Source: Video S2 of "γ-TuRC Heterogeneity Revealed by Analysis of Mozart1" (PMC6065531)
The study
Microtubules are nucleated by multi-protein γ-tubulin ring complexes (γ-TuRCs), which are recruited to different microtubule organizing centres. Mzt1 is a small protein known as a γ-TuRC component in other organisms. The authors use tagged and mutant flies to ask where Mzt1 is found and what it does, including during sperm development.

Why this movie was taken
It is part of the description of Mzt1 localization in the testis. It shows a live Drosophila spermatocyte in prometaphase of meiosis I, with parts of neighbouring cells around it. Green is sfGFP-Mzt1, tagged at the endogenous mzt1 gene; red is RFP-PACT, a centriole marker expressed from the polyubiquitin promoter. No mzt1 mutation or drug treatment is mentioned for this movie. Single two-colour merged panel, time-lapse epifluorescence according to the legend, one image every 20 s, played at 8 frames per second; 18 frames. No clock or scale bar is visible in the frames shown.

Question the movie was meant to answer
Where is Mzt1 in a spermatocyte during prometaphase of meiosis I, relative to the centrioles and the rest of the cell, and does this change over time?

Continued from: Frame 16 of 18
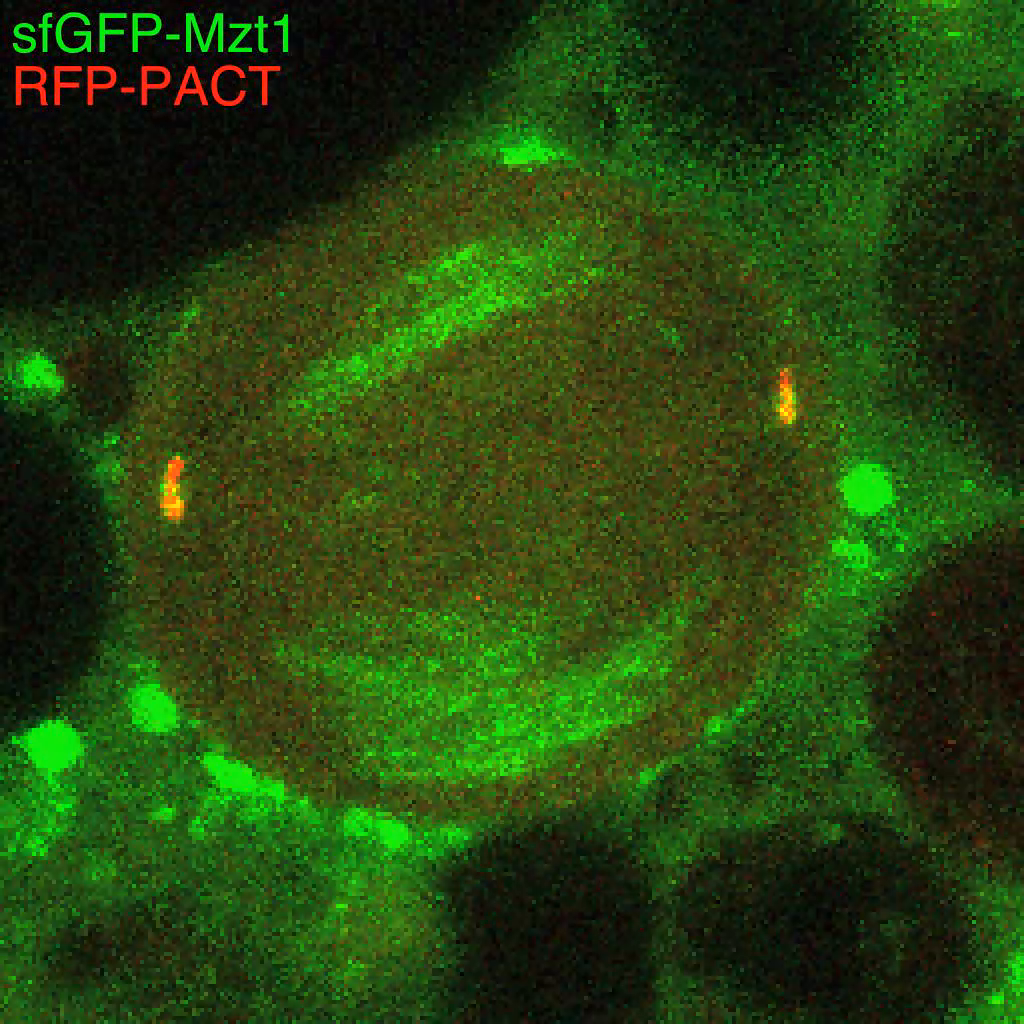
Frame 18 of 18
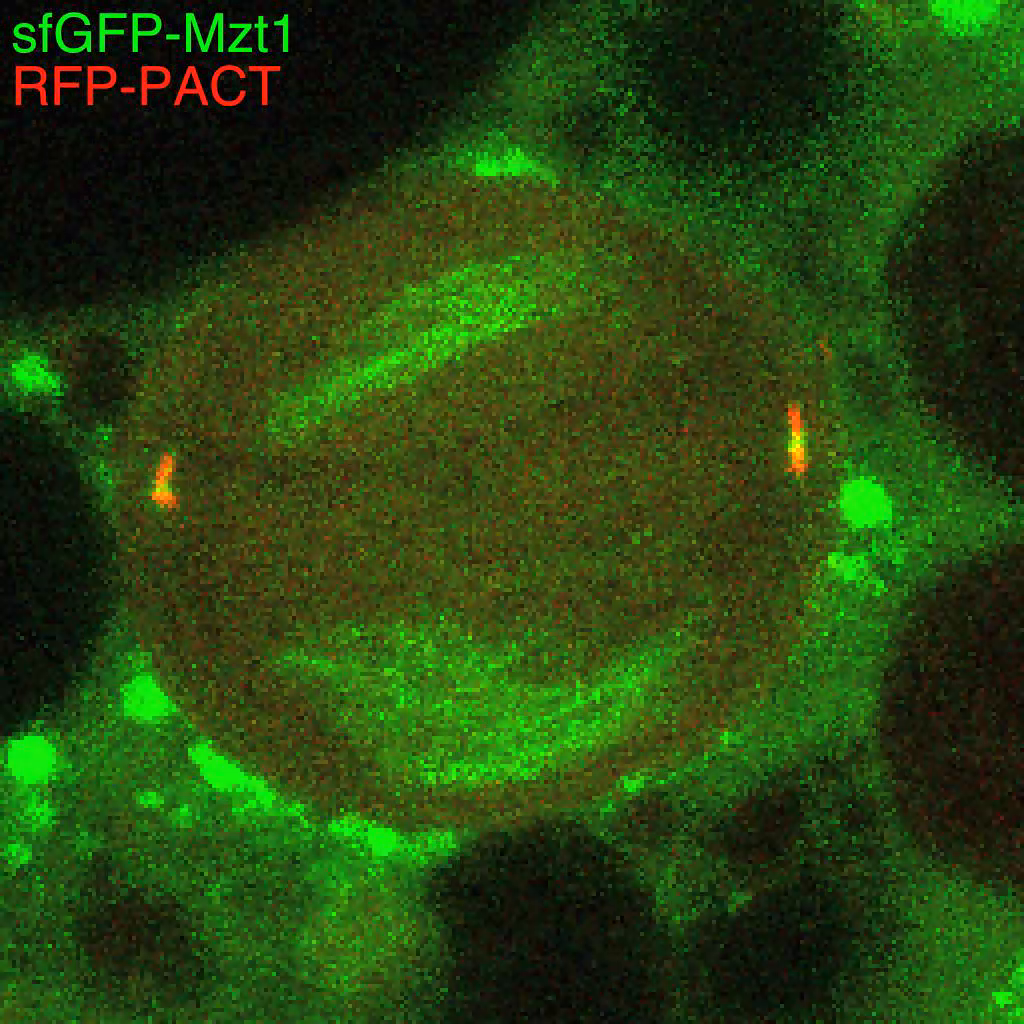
The spindle poles hold their orientation for about 20 s, then swing roughly 4° further in the same sense as before. The flanking bands also hold still and then turn with the poles, the upper by about 3° and the lower by about 6°, while the bodies outside the cell turn only 1–2°. The coupling between poles and lining organelles therefore holds to the end. Pole separation shows no sustained increase, so anaphase elongation is still not evident.

At the left centriole, RFP-PACT and Mzt1 fade together and then return, most likely because it left and re-entered focus. On the right rod, now seen at fuller length, Mzt1 is concentrated mid-length and both tips carry mainly RFP-PACT; its lower tip was probably foreshortened before. A fixed channel offset alone explains this less well. If the rod is a centriole pair opened out nearly end to end, Mzt1 lies near the junction.

Across almost six minutes, Mzt1 stays centriole-associated without a visible pericentriolar cloud. It may therefore be absent from, or sparse in, the γ-TuRCs expected around meiotic centrosomes, but γ-tubulin is not labelled here.

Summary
In male meiosis I, two centrosomes organise the spindle that separates homologous chromosomes. Each carries long centrioles, marked by RFP-PACT. In other work γ-tubulin moves from these centrioles into pericentriolar clouds as meiosis begins (PMC3438536), so Mzt1 would form a cloud there if it accompanied γ-TuRCs in quantity.

The poles are already opposite one another at 0 s, and Mzt1 lies on the RFP-PACT rods. It remains there until 340 s without building a broad cloud. Meanwhile the pole axis rocks: tilt is about 7° at 0 s, 2° at 40 s and 6° at 100 s, reaches about 22° at 240 s, and falls to about 4° by 340 s, with frequent reversals between. The flanking bands, especially the upper one, turn with most swings while bodies outside the cell turn much less, suggesting that poles and spindle-lining organelles are coupled. A local tissue shift explains one small swing near 220 s. Cortical dynein pulling on astral microtubules could drive the rest, but neither is labelled. Pole separation rises by about 8% at 180 s and ends only about 5% larger, with no sustained anaphase-like elongation.

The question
Mzt1 is concentrated on the centrioles at both poles throughout, unevenly along each rod, with no obvious pericentriolar cloud. Frames 1, 6, 11, 14 and 18 show this, and nothing suggests progressive recruitment or loss; fading at the left pole in frames 13 and 17 affects both markers and fits defocus. The tag itself does not prevent broader foci: in the same paper's movie with ubiquitous-promoter sfGFP-Mzt1, many foci widen and later shrink. The movie answers clearly for centriole association and its persistence over almost six minutes, but only partly for the rest of the cell. Diffuse cytoplasmic signal probably includes soluble Mzt1. The flanking bands could be Mzt1 near mitochondria, as reported with another GFP-Mzt1 line (PMC8511327), or autofluorescence; the peripheral bodies are equally unresolved. A sparse pericentriolar or spindle pool cannot be excluded. Without γ-tubulin, the movie cannot show whether Mzt1 is missing from γ-TuRCs.

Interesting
First, Mzt1 occupies only part of the RFP-PACT rod. On the right it peaks from the middle toward the lower part, where RFP-PACT usually dips; on the left it is richest near the corner of an L-shape that appears in frames 4, 5, 7 and 10. Both fit enrichment near the hinge, or proximal ends, of a V-shaped centriole pair, because GFP-PACT is absent from the hinge (PMC3438536). I am fairly sure it is uneven, but the junction is a guess; tilt and channel offset interfere. Super-resolution imaging with proximal and distal markers, and channel-calibration beads, would test this.

Second, the spindle axis rocks within a comparatively still cell, most strongly at frame 13. This could reflect unbalanced cortical pulling. I am fairly confident of the rocking, but the mechanism is a guess. Faster imaging of microtubules and the cortex, with astral ablation, would test it; dynein loss alone would be hard to read, since it detaches centrosomes from the spindle poles in these cells (PMC6713755).

Third, neighbouring RFP-PACT spots show no obvious Mzt1 (frames 6 and 14). Mzt1 recruitment might depend on cell type or stage. Confidence is low because the spots are dim and probably defocused. Z-stacks of staged testes, quantifying Mzt1 relative to PACT, would test this.

